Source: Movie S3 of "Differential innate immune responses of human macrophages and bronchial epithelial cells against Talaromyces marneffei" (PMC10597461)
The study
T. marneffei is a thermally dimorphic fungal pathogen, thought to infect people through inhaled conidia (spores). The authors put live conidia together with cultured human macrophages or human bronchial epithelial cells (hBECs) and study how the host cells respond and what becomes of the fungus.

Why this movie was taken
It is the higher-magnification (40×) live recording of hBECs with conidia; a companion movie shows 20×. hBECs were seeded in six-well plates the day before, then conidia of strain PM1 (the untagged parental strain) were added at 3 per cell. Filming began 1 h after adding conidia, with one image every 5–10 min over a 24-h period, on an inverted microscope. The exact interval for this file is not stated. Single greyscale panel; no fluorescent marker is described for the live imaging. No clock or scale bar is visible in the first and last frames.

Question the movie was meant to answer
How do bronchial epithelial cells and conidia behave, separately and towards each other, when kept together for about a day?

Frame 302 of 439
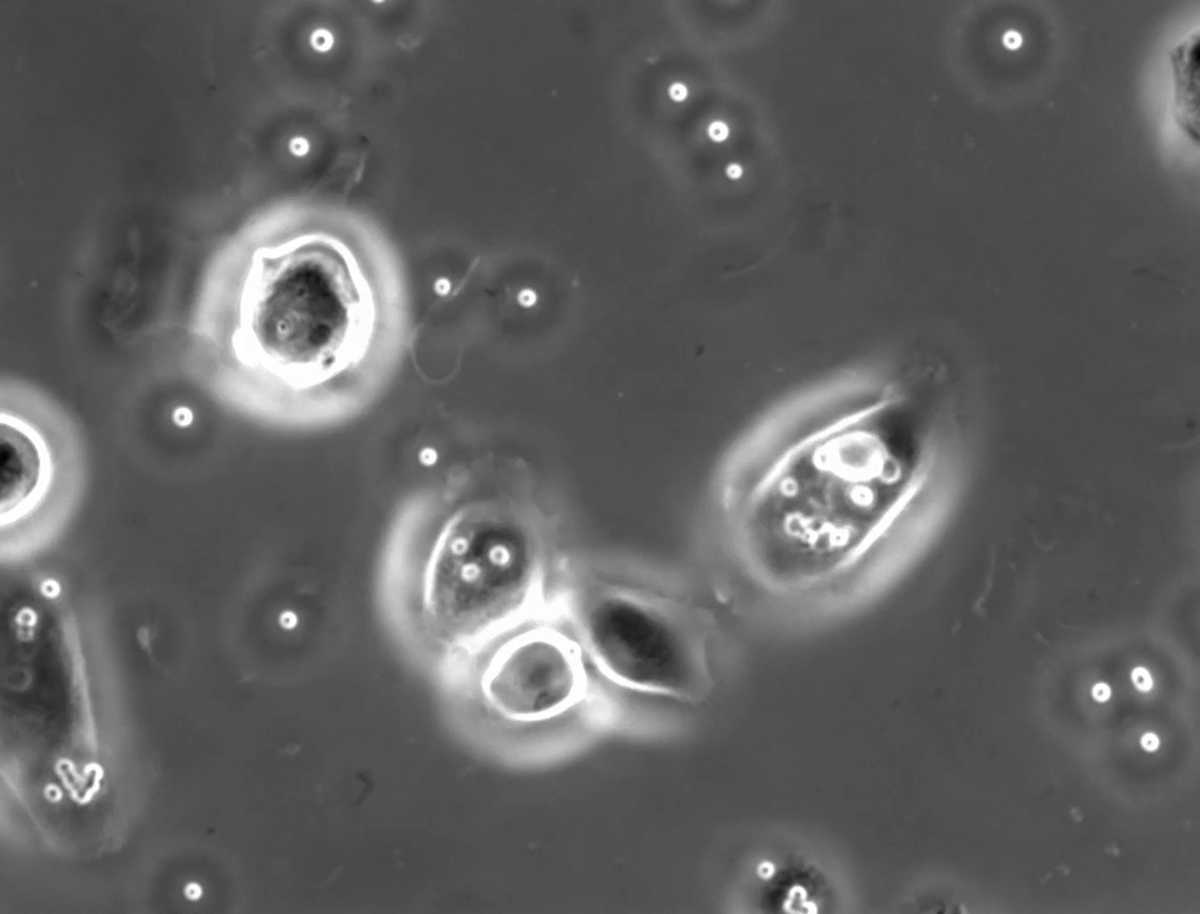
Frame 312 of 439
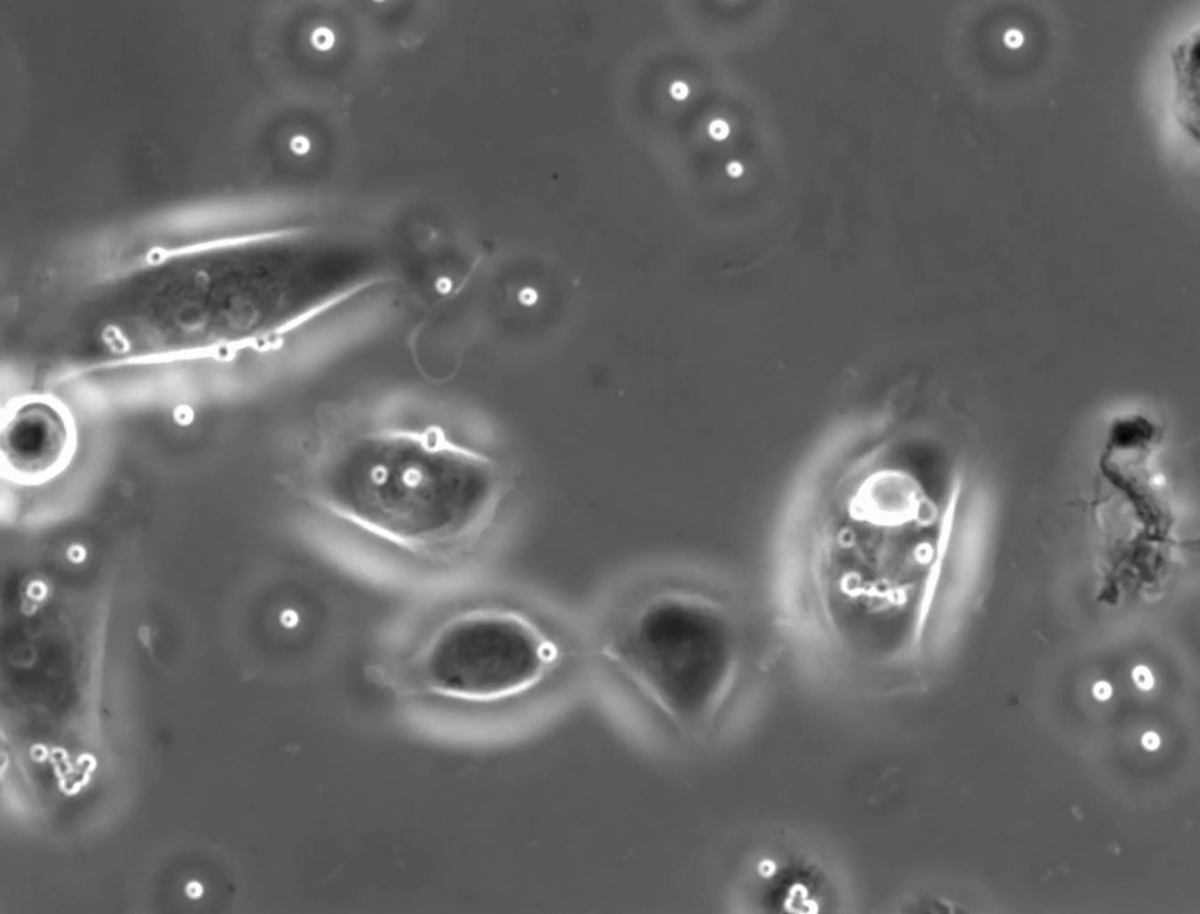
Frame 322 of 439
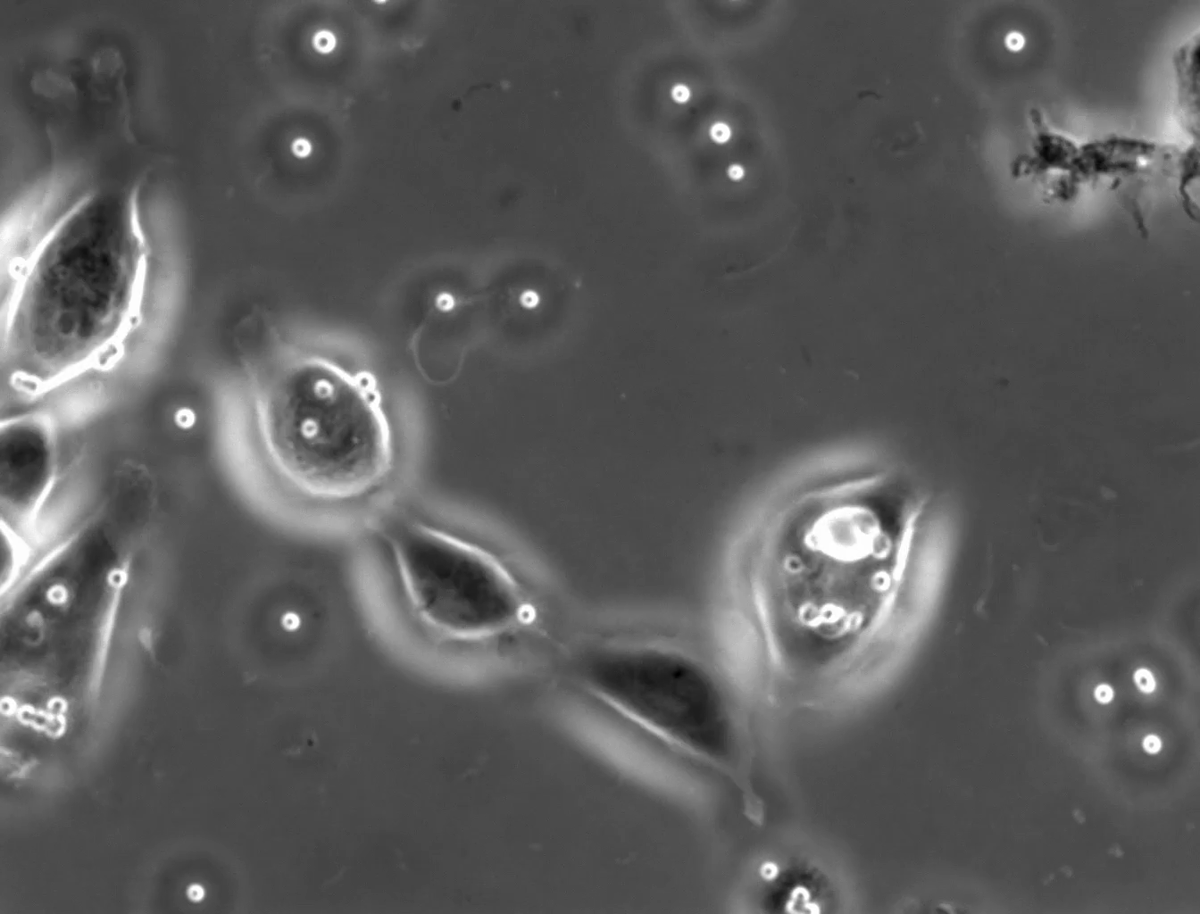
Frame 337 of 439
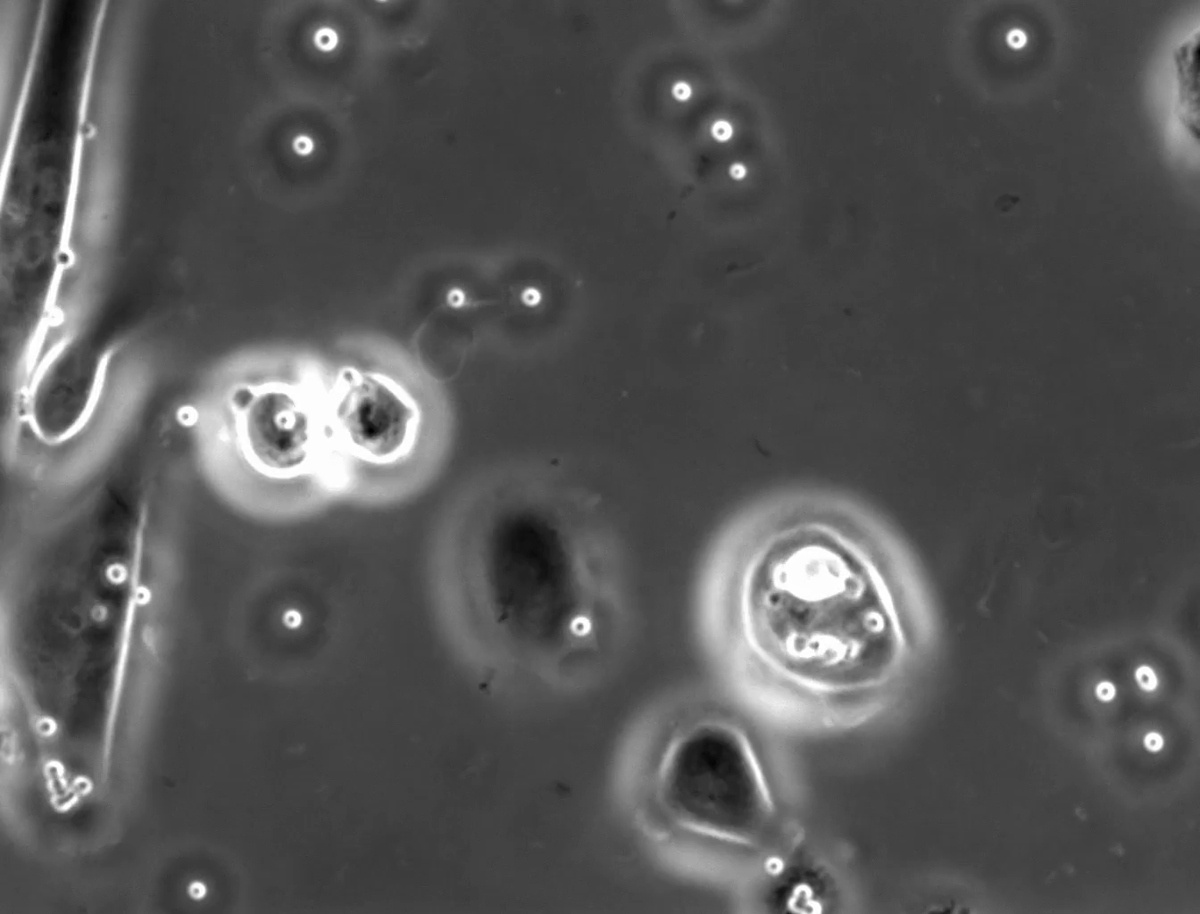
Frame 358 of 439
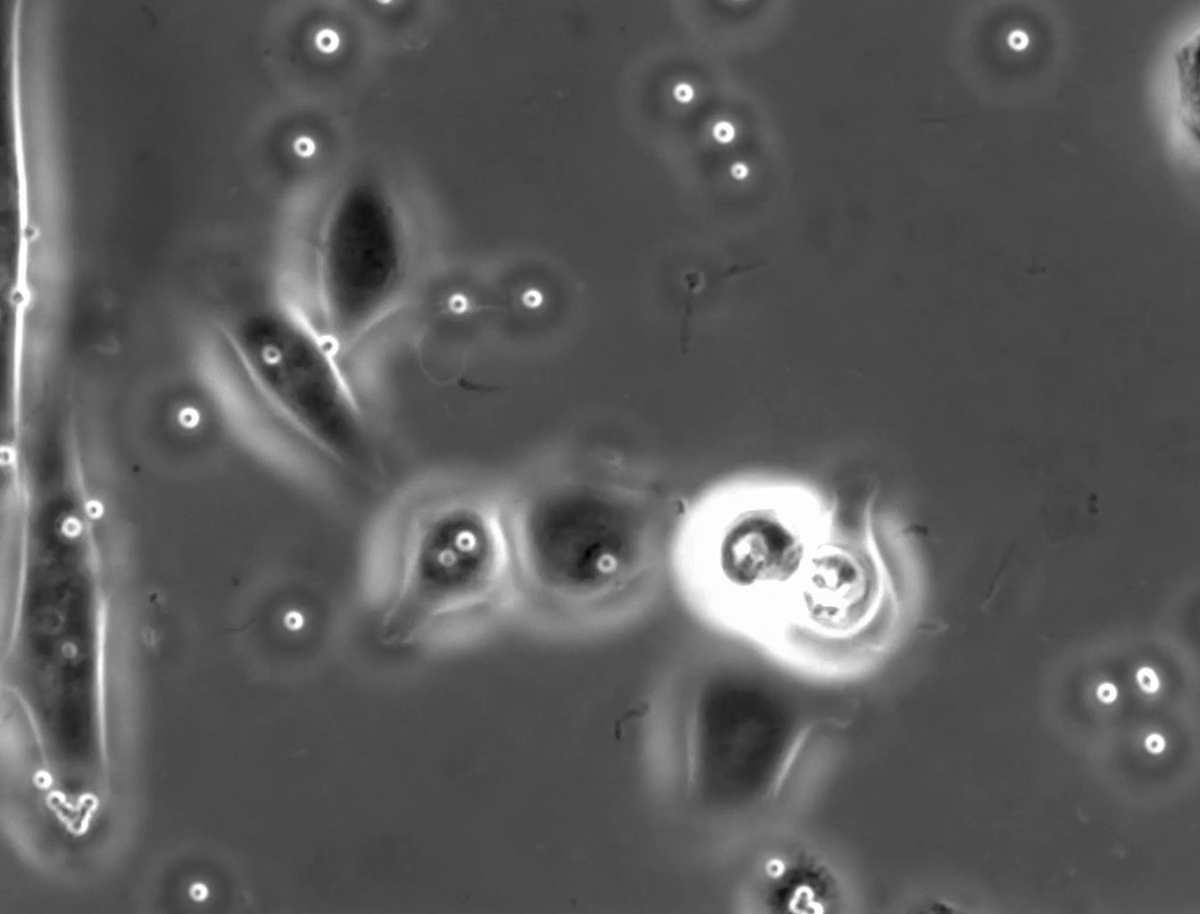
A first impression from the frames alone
The cell that rounded and respread without dividing may end the movie with two nuclei. Seen: the large spindle becomes nearly round with dark contents at 302 and is one elongated cell again by 312. At 425-438 the long edge cell, much larger than the newly divided cells, shows two pale rounded zones, each with one dark body, resembling two nuclei with a nucleolus each. Known: mitotic slippage or failed cytokinesis can leave a large binucleate or multi-micronucleate cell. Inference: this spore carrier may have aborted division, possibly because cargo obstructed cytokinesis, or may already have been binucleate. The notes treated the rounding as a temporary shape change and did not explain these paired bodies. Identity across the edge exit is uncertain, and no metaphase plate was seen.

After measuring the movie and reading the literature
Two nuclei were probably there before the rounding
One large lung airway cell carrying fungal spores does seem to end the movie with two nuclei, but a similar pair of bodies is visible hours before it briefly rounds up, and an uninfected control picture in the same paper shows such a cell too, so the movie gives no evidence that spores made a division fail.

What cannot be tested comes first. This is one cell, filmed without a nuclear or membrane marker and partly out of view at frames 358-401. Whether it has two nuclei, and whether they are the bodies seen earlier, are readings of phase contrast.

The reader saw a large spore-carrying bronchial cell round up at 302 and respread without dividing, and a large edge cell ending the movie with two nucleus-like zones. Both sightings hold. The two are probably the same cell: its edge stays at the image border and a conidium doublet marks its flank.

A new division failure at 302 is not supported. First, time: the file holds 268 unique images, roughly five minutes apart. The cell is round in one of them. In 3 of 3 dividing neighbours the round phase lasted about 6-12 images and ended in two daughters. No chromosome plate is seen at 302, and the same cell shortens or partly rounds at other times.

Second, order: the reader's own refuting condition was the same paired bodies before 302. By eye, two pale bodies lie side by side in 4 of 4 unique images at 198-203 and 10 of 10 at 266-281. They are 58-65 px apart at 270-276, against 60-74 px for the pair at 401-438. On re-entry a pale-rimmed pair turns into dark nucleoli.

Against this reading: the earlier bodies lack dark cores, their contrast to the immediate rim is near zero, the brightness measure failed to find a neighbour's single body, and a supposed focus reversal at 432 was not confirmed. Automatic spacing was unusable. The early bodies could therefore be vesicles. That would leave the time of binucleation open, but would not turn one round image into a mitosis.

Third, background: the paper's uninfected control, Fig. S4, contains at least one clear cell with two abutting nuclei, and binucleate-looking cells appear in the first frame of Movie S2, uncounted. A cell with two nuclei does not need the fungus.

The paper reports division of infected cells, not this. Cargo-blocked cytokinesis is established for asbestos in bronchial cells and for Salmonella and other cargo, with 15-20% binucleate uninfected RPE1 cells in one study.

Verdict: probably a binucleate cell, probably so before it rounded; no sign of aborted division; cause untested. Counting binucleate cells with and without spores would be needed.

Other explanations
1. Aborted mitosis or slippage at 302: about 4%. For: no division follows; dark contents. Against: 1 image round against 6-12 in 3 of 3 dividing neighbours; no plate; earlier pair.
2. Failed cytokinesis before the clear part of the film: compatible with the best explanation, being one way the cell could have become binucleate. No such event was noticed from about 73 on; before that focus is poor. A role for spores in it: about 4%.
3. Early pale bodies are vesicles, so binucleation before 302 is unproven: about 12%. For: no dark cores and near-zero rim contrast; the Fig. S4 legend reports vesicles at 24 h. Against: two in 14 of 14 images, same spacing, and the pale-rimmed pair at 401-402 becomes dark nucleoli by 410.
4. Edge cell is a different cell: about 10%. Against: continuous edge and doublet. If true, the link to 302 disappears.
5. One nucleus with two nucleoli: about 7%. For: multiple nucleoli per nucleus occur in Fig. S4. Against: two pale zones with a dark line between them, 430-438.
Rivals 3-5 overlap, so these figures do not sum exactly.

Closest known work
PMC5355243 (opened by keyword), the nearest: live imaging of human bronchial epithelial cells; asbestos causes cytokinesis failure, 28.6% of divisions binucleate against 0.92% untreated. Same: cell type, engulfed particles, live imaging. Differs: failures watched and counted; here none is seen.
PMC4936369 (opened): Salmonella microcolonies block cytokinesis; about 50% of infected and 15-20% of uninfected RPE1 cells binucleate; cites beads, Chlamydia inclusions, engulfed cells and fibres as blocking the furrow.
PMC10996137 (opened): Toxoplasma raises binucleate counts in all host cells tested.
PMC5127043 and PMC4910772 (search result only): nanoparticles and carbon nanotubes.
Left as new: nothing that this movie can support. No Talaromyces paper on host binucleation appeared in the searches.

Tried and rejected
Mitotic slippage at 302, tested by round-phase length and plate appearance against 3 dividing neighbours: rejected. Spliced or repeated frames: regular duplication only, making 302-303 one image. Automatic spot-snapping: rejected, locked onto conidia. Single-body positive control of the brightness measure: failed. Focus reversal of nucleoli at 432: not confirmed. Pair before 159: not resolvable. Binucleate count in Movie S2: not attempted, borders unreliable.

